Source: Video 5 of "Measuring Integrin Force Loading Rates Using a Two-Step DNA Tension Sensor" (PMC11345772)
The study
The authors build a DNA probe carrying an RGD ligand for integrins, anchored sparsely to glass. A hairpin in it unfolds above about 4.7 pN and its duplex shears irreversibly above about 47 pN; each step changes the fluorescence, so single-molecule forces from live cells can be timed.

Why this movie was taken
It is one of a set, one per cell, that maps automatically detected shearing events onto the cell image. The cell is an NIH-3T3 mouse fibroblast, seeded on the probe surface about 25 min before imaging; no drug or mutant is mentioned. Greyscale is reflection interference contrast (RICM), which images the cell-substrate contact. Donor and FRET fluorescence, recorded in parallel, are not shown. A red circle marks a probe shearing event and appears at the frame of rupture; 'Count' is the running total and 'Frame' the frame number. One panel; axis numbers are probably pixels. Imaging was at 0.1 Hz (nominally 10 s per frame); no clock or scale bar is printed.

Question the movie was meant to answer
Where and when do shearing events occur relative to the cell as it interacts with the surface?

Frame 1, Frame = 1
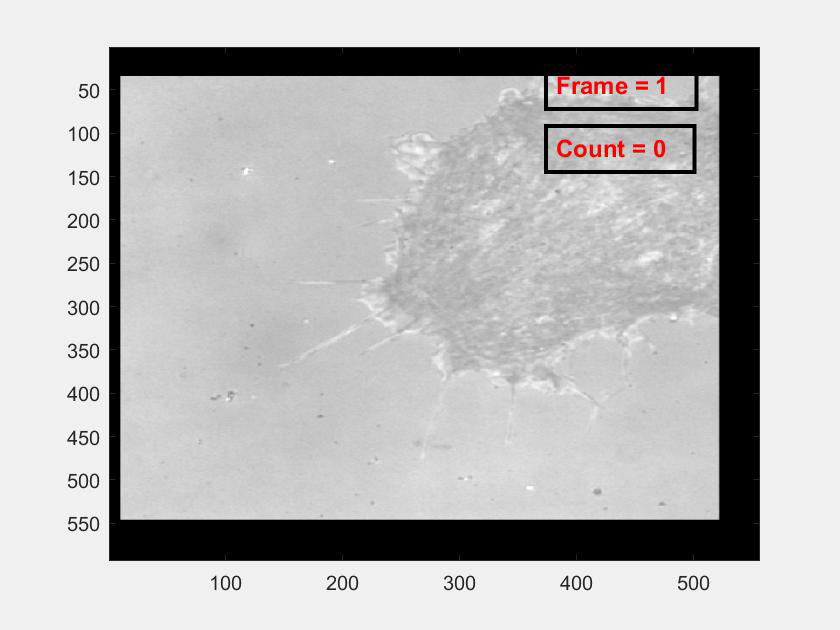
This mouse fibroblast holds the glass through integrins, transmembrane receptors that bind RGD outside the cell and couple through talin and vinculin to actin inside. In fibroblasts generally, actin polymerisation pushes the margin outward, while retrograde actin flow and myosin II pull inward on engaged integrins, and load helps adhesions mature. Here the RGD sits on sparse DNA probes: about 4.7 pN opens the hairpin, and about 47 pN shears the duplex irreversibly. Each mark will therefore report one probe pulled to rupture, not the force across a whole adhesion, and integrins pulling less hard will go unmarked.

About 25 minutes after seeding, the cell has already spread. RICM shows a broad, mostly dark footprint, meaning membrane close to the glass, with brighter patches where it probably sits higher. The margin is uneven: paler, ruffled lobes suggest loosely attached lamellipodia, while concave arcs between pointed anchorages suggest contractile tension along the edge. Thin straight processes reach well beyond the body; they could be filopodia probing outward or retraction fibres left by a withdrawing edge, and one frame cannot distinguish them. The count is zero, the baseline before any detected rupture, which does not mean the integrins are unloaded.

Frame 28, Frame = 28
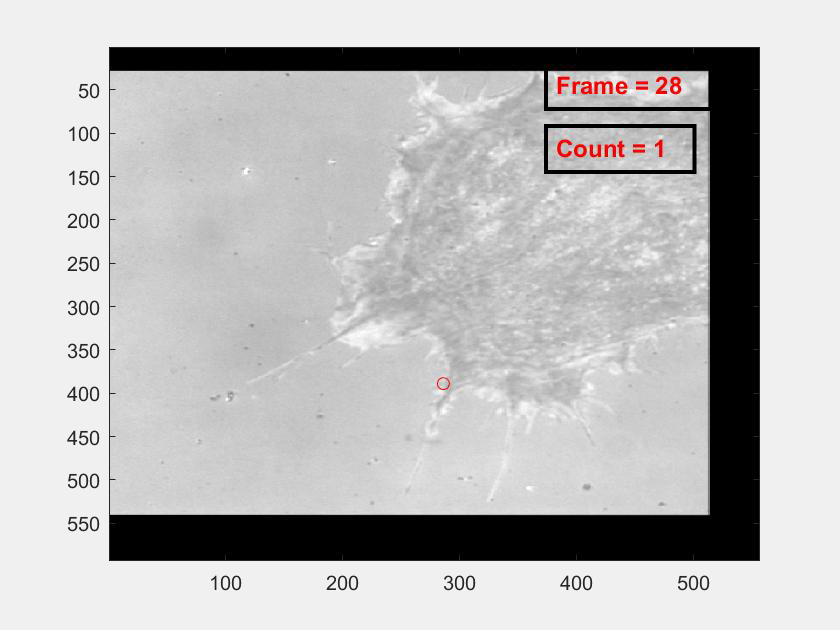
The fibroblast is still spreading, pushing actin-rich protrusions out from several parts of its margin. The leftward lobe widens, narrows and then broadens again, ending further out. This stop-and-go pattern suggests that actin polymerisation competes with retrograde flow and contraction until new adhesions stabilise part of the gain. Pale RICM contrast suggests that the newest membrane is not yet closely attached. The long processes on the left and lower margins lengthen, which favours growing filopodia over passive retraction fibres for these; another on the left disappears early.

The first rupture registers between frames 23 and 28, after roughly four minutes at the nominal rate. It lies in the narrow notch at the base of a lower process, at the cell edge rather than beneath the centre. An integrin there probably carried actomyosin load concentrated where the process joins the margin. One event cannot establish a peripheral preference, and the sparse probes sample few integrins.

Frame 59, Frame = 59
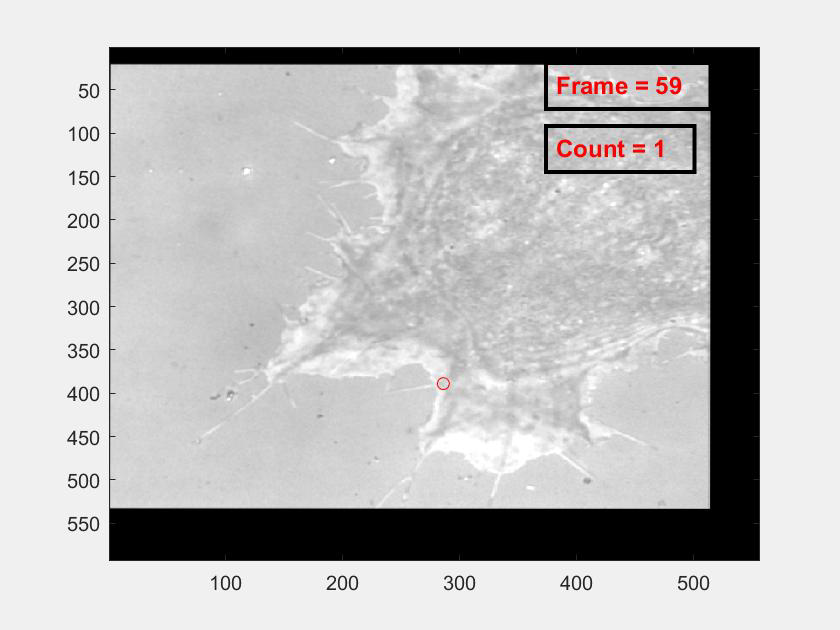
The fibroblast extends membrane along its existing processes, turning slender anchors into broad protrusions. On the left, the long process reaches further out first, and the lobe then follows its shaft. Below, a sheet fills the gap between two processes and advances past their former bases. Actin polymerisation, probably Arp2/3-branched at the sheet edge, would drive this, while the filopodial bundles likely offer adhesion points to build on. Both lobes keep a pale front, but the lower lobe's base darkens behind it, suggesting that membrane settles closer to the glass as adhesions form. Concave edges persist between the lobes, consistent with contractile tension. Short filopodia multiply on the left margin, some transient.

No new rupture registers over about five nominal minutes, despite this vigorous advance. Protrusion here therefore proceeds without frequent detected shearing: new adhesions may pull below about 47 pN, or too few engaged probes are sampled. The first rupture site remains near the concave edge while the lower lobe has grown well beyond it.

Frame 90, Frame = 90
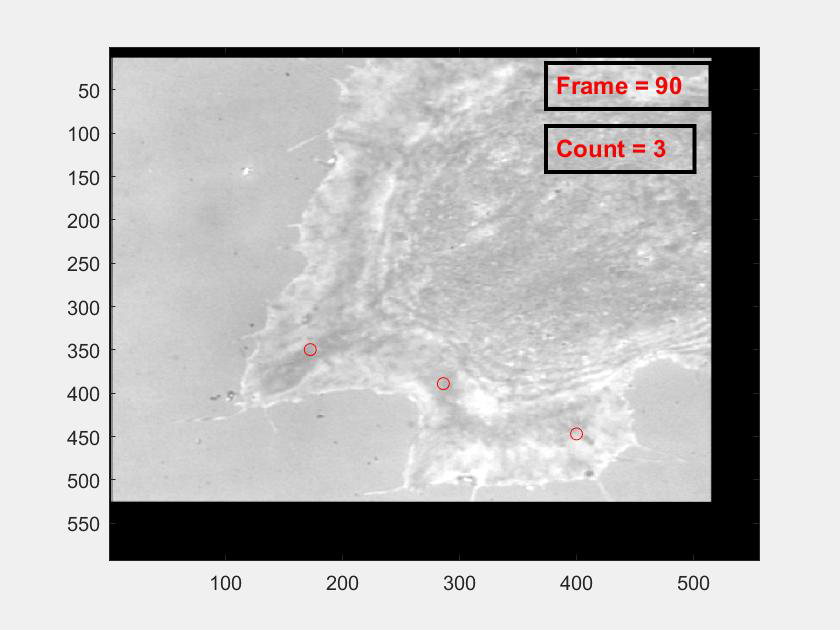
The fibroblast consolidates separate protrusions into a continuous lamella. Membrane fills between the left-margin filopodia, absorbing most of them, while the lower lobe advances and widens. The concave edge between lobes also moves outward, leaving the first rupture site inside the footprint; actin-driven protrusion is outrunning contractile tension there. Much of the left lobe darkens, suggesting closer contact. A pale band sharpens between left lamella and cell body, probably raised membrane, while curved striations strengthen along the lower body border. These could be actomyosin arcs, though RICM cannot identify actin.

Two more probes rupture, one in the lower lobe's outer flank between frames 69 and 75, then one in the left lobe between frames 80 and 85. Both lie behind the advancing front, where retrograde flow and myosin probably load integrins in maturing adhesions. None registers beneath the central body, but three events remain few, and probes there may have sheared before imaging.

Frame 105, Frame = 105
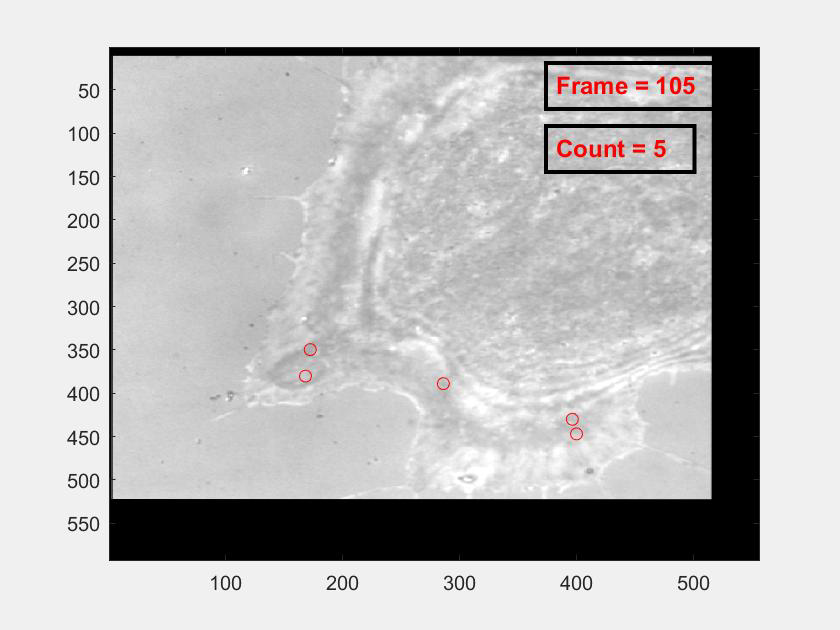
The fibroblast is now loading integrins hard enough to rupture probes close to two of its earlier rupture sites. One probe shears in the lower lobe between frames 97 and 100, slightly inward of the earlier rupture there; another follows in the left lobe by frame 103, at the edge of its dark, close-contact patch and a little further from its earlier neighbour. Because shearing is irreversible, each mark is a different probe. The pairing suggests regions that keep transmitting high force, probably through continuing actin flow and myosin contraction, although two pairs could be chance.

The lower lobe keeps advancing, while the left margin has nearly stalled and its long tip process shortens. The cell body's border shifts slightly outward, narrowing the left lamella, as if the body were moving forward over anchored membrane. Alternating bands sharpen along this border; they may be interference fringes from sloping membrane, so my earlier actomyosin-arc reading is less secure. All five ruptures lie in the peripheral lamella.

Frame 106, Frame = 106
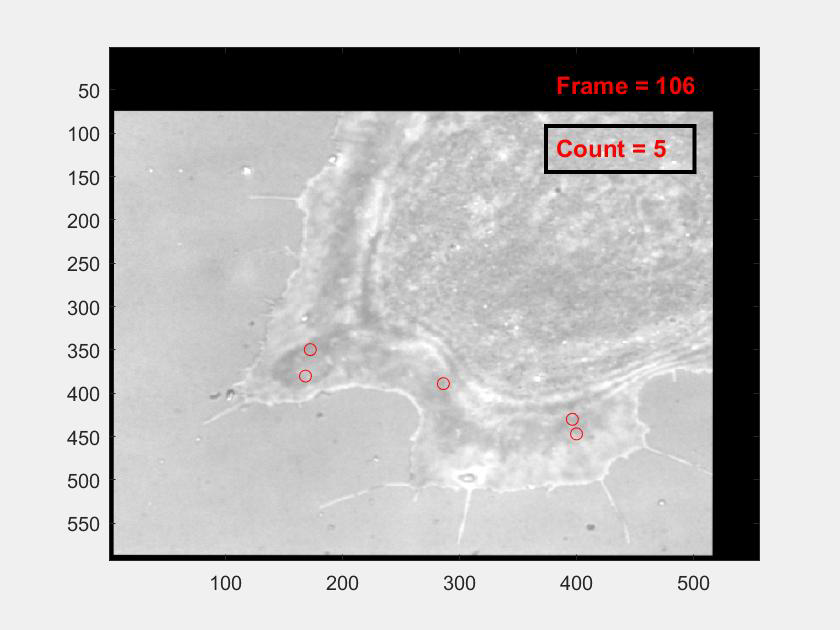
The fibroblast changes little in this single step. The field has been shifted and the focus is sharper, so the newly visible lower front was probably there already. It shows the lower lobe as a sheet with a fairly smooth edge, carrying several slender processes that reach well beyond it onto bare glass. These are probably filopodia of bundled actin probing for RGD ahead of the lamellipodium, though retraction fibres cannot be excluded without seeing them grow. The sheet's pale outer rim and darker interior fit loosely attached new membrane ahead of closer, older contact.

No new probe shears. The paired ruptures in the lower lobe can now be placed behind a visible front, in the darker lamella rather than at the edge or along a process. Integrins there probably bear load from retrograde actin flow and myosin.

The left tip process looks longer again in better focus, so the shortening I described earlier may have been partly defocus.

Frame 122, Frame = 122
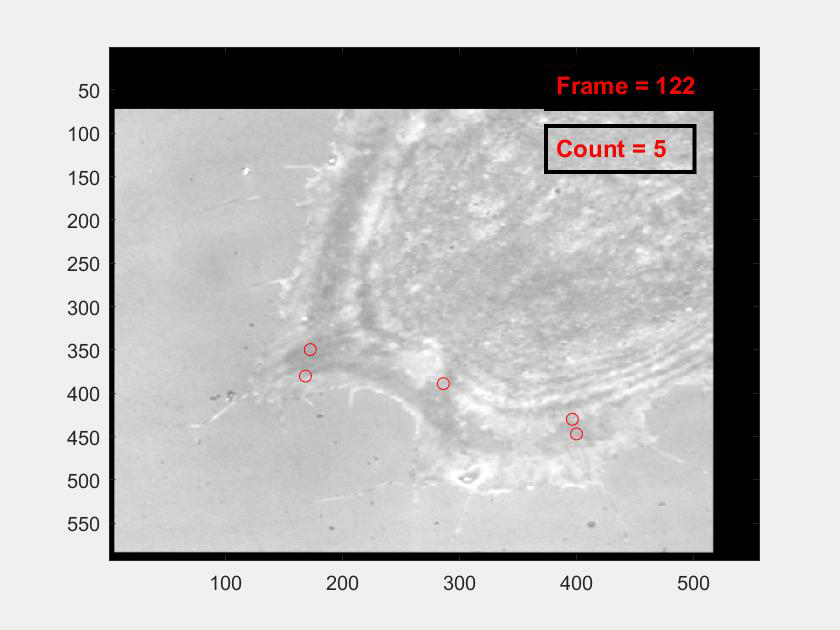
The fibroblast shifts from advancing to partly withdrawing, most clearly in the left lobe. Its lower margin draws inward and frays into short spikes, leaving the outer left rupture site close to the edge instead of well inside. These spikes look more like retraction fibres, membrane tethers held at residual adhesions, than new filopodia. The lobe's dark close-contact patch also shifts toward the cell body, as expected if contraction or retrograde flow carries the contact zone inward. The lower lobe holds its front without obvious gain and keeps its long slender processes, although they grow paler. A short forked process appears on its outer flank and is gone within about a nominal minute, as exploratory filopodia do.

A dark band now bridges the two lobes behind the concave edge, and a pale patch expands between it and the cell body, beside the first rupture site. Membrane there is probably lifting over a contact strip under tension, with myosin-driven contraction balancing or exceeding actin protrusion. Softer focus may exaggerate the margin's fraying.

No probe shears over nearly three nominal minutes, so visible retraction does not guarantee detected rupture: integrins may release before about 47 pN, or the sparse probes may miss those under load.

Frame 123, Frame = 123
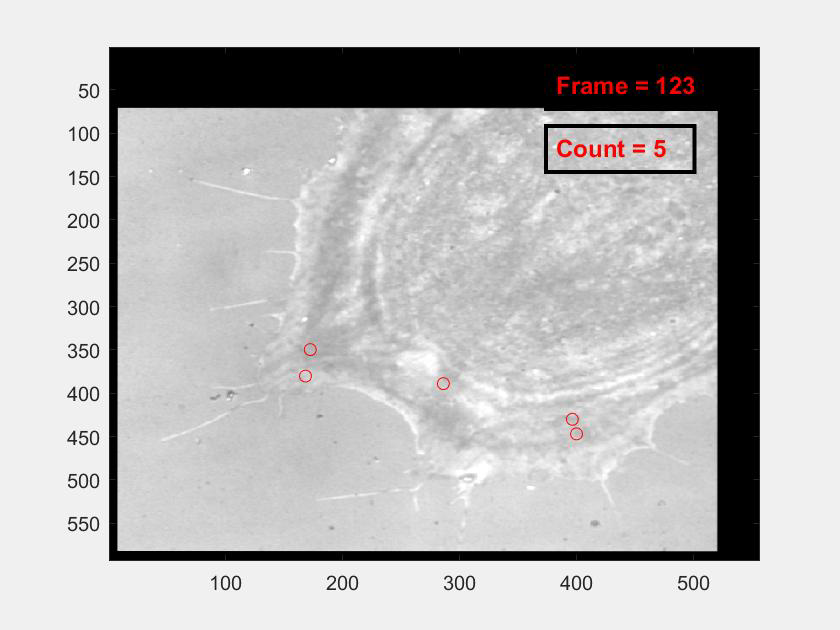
The fibroblast is pulling its margin inward between fixed points, so contraction now seems to exceed protrusion in the lower lobe too. Its front recedes slightly, and its outer flank hollows into smooth arcs between pointed corners that taper into thin processes. This shape fits actomyosin tension along an edge that integrin adhesions hold at the corners. On the inner flank, a long process stays in place while the sheet behind it withdraws, which favours a retraction fibre there. So much change in one step, along with a shifted field and sharper focus, suggests that imaging may have paused, so the rate of retraction is uncertain.

The left margin shows long, straight processes more clearly; focus alone could explain much of that. The left lobe's edge beside the bay is now smooth, but spikes remain nearer its tip even in this sharper frame, so the fraying there is real.

No probe shears, and the lower pair of rupture sites remains inside the footprint. The reshaping produced no detected rupture, although untagged or less strongly loaded integrins may carry the tension.

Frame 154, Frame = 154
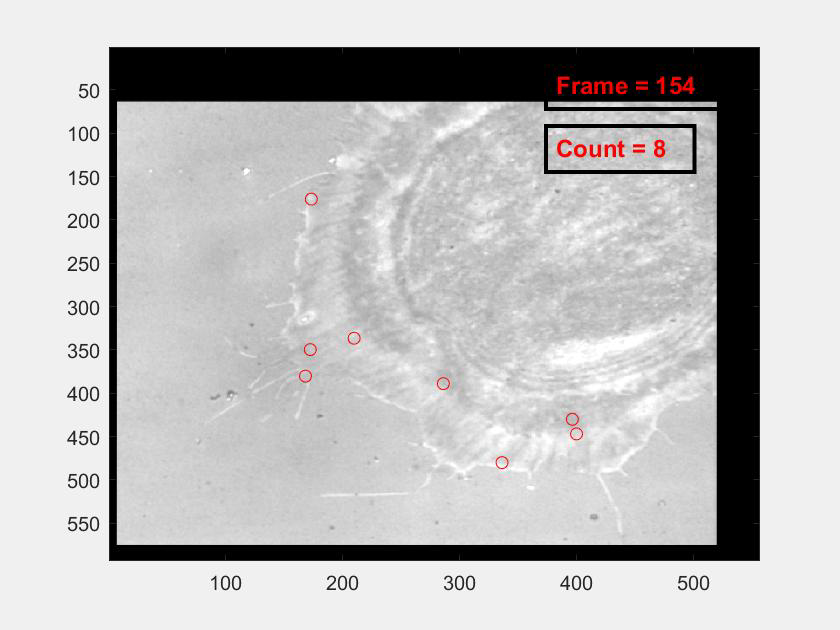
The fibroblast withdraws its left lobe and reorganises the lamella behind a margin that elsewhere moves little. The lobe's tip draws back toward the cell body, leaving a fan of thin, straight processes on the glass it gives up. Most are probably retraction fibres held at residual adhesions, although a few may be new filopodia. The two older left rupture sites end near the sheet's edge among these fibres. The bay between the lobes does not fill: its smooth arc straightens almost in place. The lower front eases back slightly, with radial striations behind it that may be ruffles or actin ribs.

The dark close-contact band moves steadily inward together with the cell body's border, and paler, striated lamella appears outside it. Retrograde flow and actomyosin contraction could carry both. The pale patch near the first rupture site fades as the band reaches it, and a bright crescent appears inside the body's lower border, where membrane has probably risen.

Two probes rupture between frames 133 and 139, one in the inner left lobe within the moving dark band and one near the lower front; a third follows by frame 146 at the upper left margin. High integrin force is thus registered while part of the cell is withdrawing. All eight ruptures lie outside the cell body.

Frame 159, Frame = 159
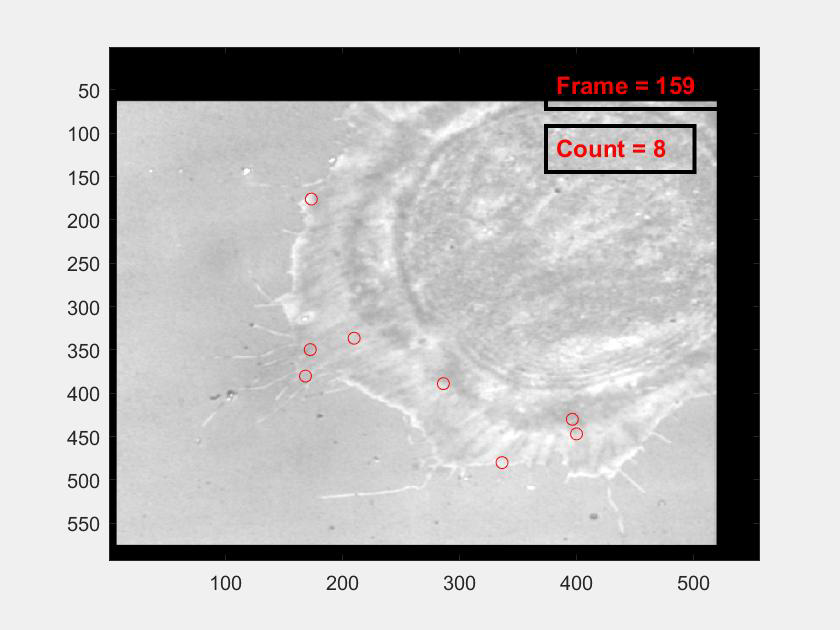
The fibroblast makes only small, local advances, with no detected rupture. The edge of the bay between the lobes, faint at first, becomes a sharp pale rim without measurably moving, while the left margin above the withdrawn lobe thickens into a more continuous rim and bulges slightly outward. The outer part of the lower front also advances slightly. Fresh actin polymerisation probably drives these loosely attached, ruffling edges. New fine processes appear beside the left lobe and along the lower outer flank, within about a minute, which favours filopodial growth there. The long process at the upper left shortens, so probing and withdrawal go on side by side.

The bright crescent inside the body's lower border dims a little, so membrane there is probably settling back toward the glass. The body border itself hardly moves, so a change in membrane height there need not involve further contraction.

The interval is too short, and the probes too sparse, for the unchanged count to show that force has fallen.

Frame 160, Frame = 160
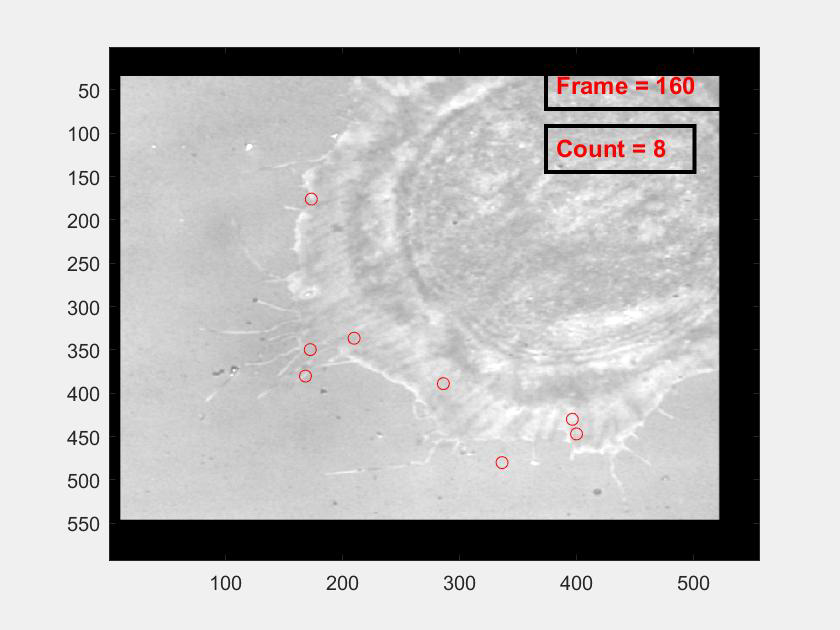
The fibroblast holds almost the same shape and attachment over this step, and no new probe shears. Debris on the glass shifts together with the cell while the rupture marks stay put, so the lower-front site now outside the cell does not show retraction. Relative to the debris, the margin, the bay edge and most long processes keep their places, as expected if integrin adhesions still hold the lamella.

One fine process now reaches from the lower front to a bright spot beside it. That spot has kept its place on the glass since before the lower lobe arrived, so it is debris and not a filopodium's tip. The process is probably a short filopodium or retraction fibre that happens to touch it, and its contrast is too faint to separate growth from a focus change.

This mismatch between marks and image is confined to the present frame. The debris had stayed in place through the earlier field shifts at frames 106 and 123, so the rupture positions given there relative to the cell edge still stand.

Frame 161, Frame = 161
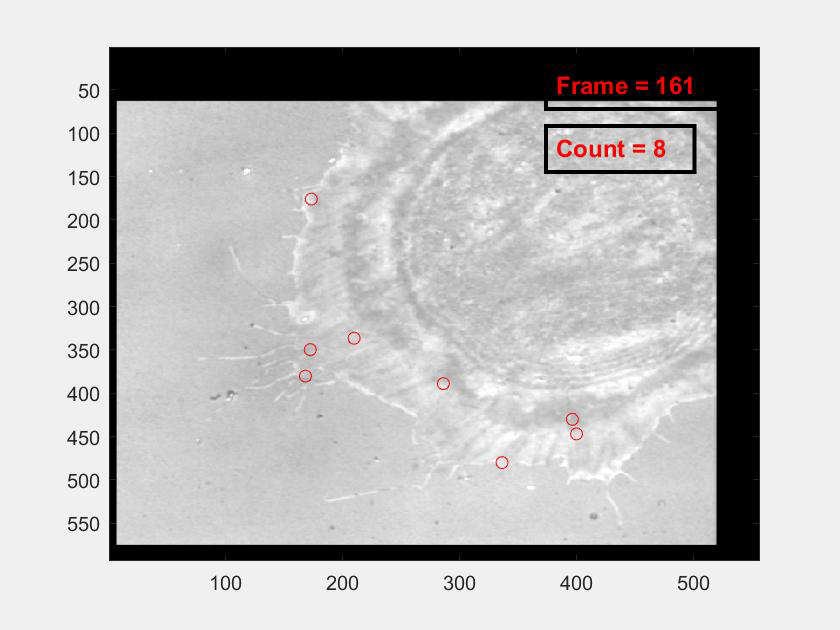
The fibroblast keeps essentially the same shape and attachments over this single step, and no further probe shears. Measured against debris on the glass, the bay edge, the lower front and its long outer process all stay in place, so integrin adhesions still hold the lamella without measurable protrusion or retraction. The lower-front rupture site again coincides with the cell margin only because cell and marks are back in register, not because the front advanced.

The fine process that reached from the lower front to the bright debris is no longer clear. The debris has not moved on the glass, so nothing suggests that the cell pulled on it. The process may have shortened, or its thin shaft may have lost RICM contrast as its height or the focus changed. A curved process on the left becomes clearer as one at the upper left fades, so one-frame appearances here are weak evidence for filopodial growth or loss.

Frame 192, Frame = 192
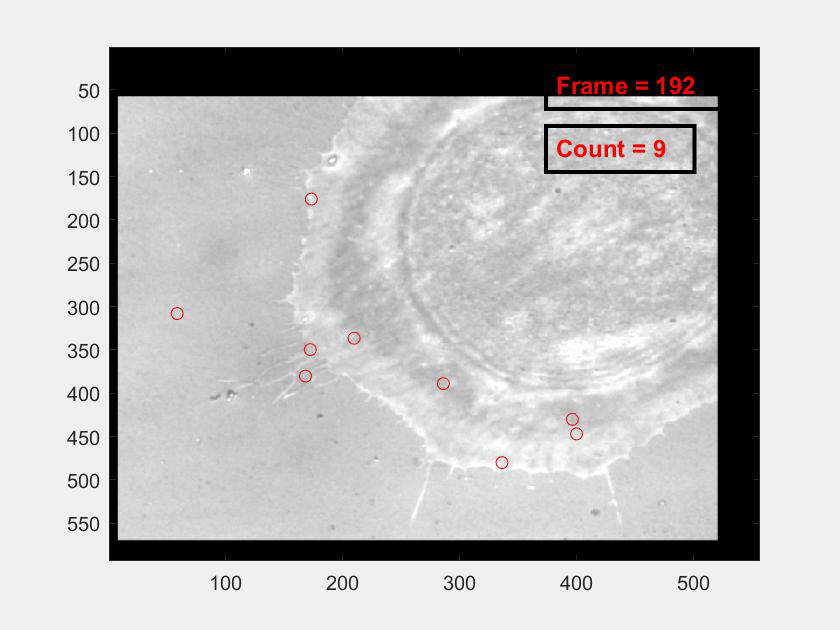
The fibroblast smooths its outline, partly by giving up ground at its left corner. Relative to glass debris, the sheet there first holds around the two left rupture sites and then draws back, leaving the outer one among thin processes on bare glass and the other close to the edge. The processes left in front of it are probably retraction fibres. The ragged bay edge becomes a smooth pale rim and the outer flank of the lower lobe evens out, both with little net gain, while the lower front nearly holds. Actin polymerisation and line tension between adhesions could together even these edges. A slanting process at the lobe's inner corner gives way to a steeper one, through either reorientation or replacement. The crescent inside the body's lower border brightens again, perhaps as membrane lifts, though focus may contribute.

A ninth rupture registers between frames 171 and 177, far out on apparently bare glass beyond any visible process. The curved left process disappears over the same period, but its tip lies well away from the mark. An unseen thin filopodium could have pulled there; spontaneous dissociation, photobleaching or false detection is at least as plausible. This event should not count as evidence of force at the cell edge.

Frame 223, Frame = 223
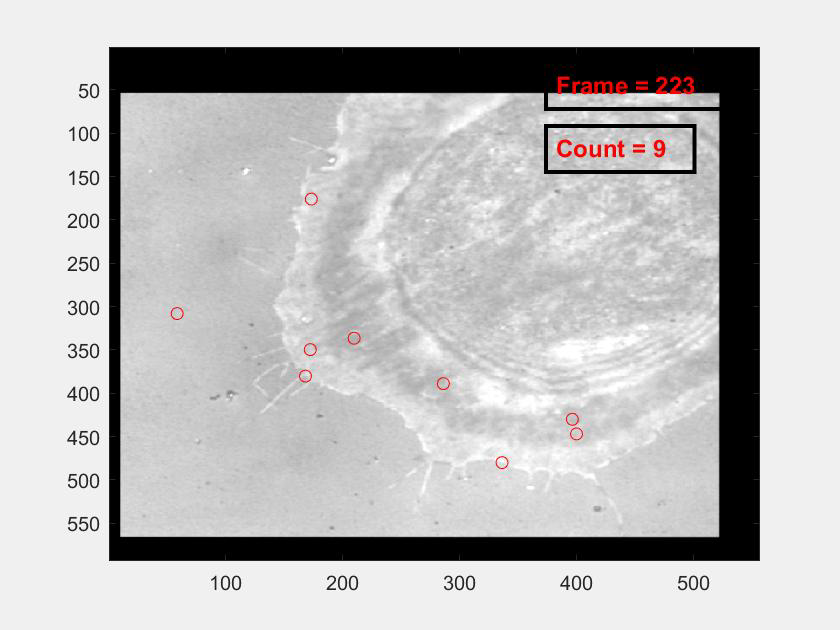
The fibroblast now re-extends its left side while its lower front gives a little ground. Relative to glass debris, the left corner moves back over glass it had given up: the inner of its two left rupture sites is well inside the sheet again and the outer one lies at its edge, probably because actin polymerisation outruns retrograde flow there. Filopodia at the left corner reach out, then shorten or bend by the end, and one at the upper left appears midway. The lower front breaks into shallow arcs between short spikes, and its outer process lengthens at the base while the tip stays near the same place. This suggests a sheet contracting between adhesions, with that process now acting as a retraction fibre.

Dark oblique streaks strengthen in the left lamella. They could be elongating adhesions or membrane drawn close along actin bundles; RICM cannot tell which. A pale patch expands between the lower lamella and the body, where membrane has probably lifted.

No probe shears over about five nominal minutes. If the streaks are adhesions, they formed without detected rupture, so maturation need not produce frequent events on sparse probes.

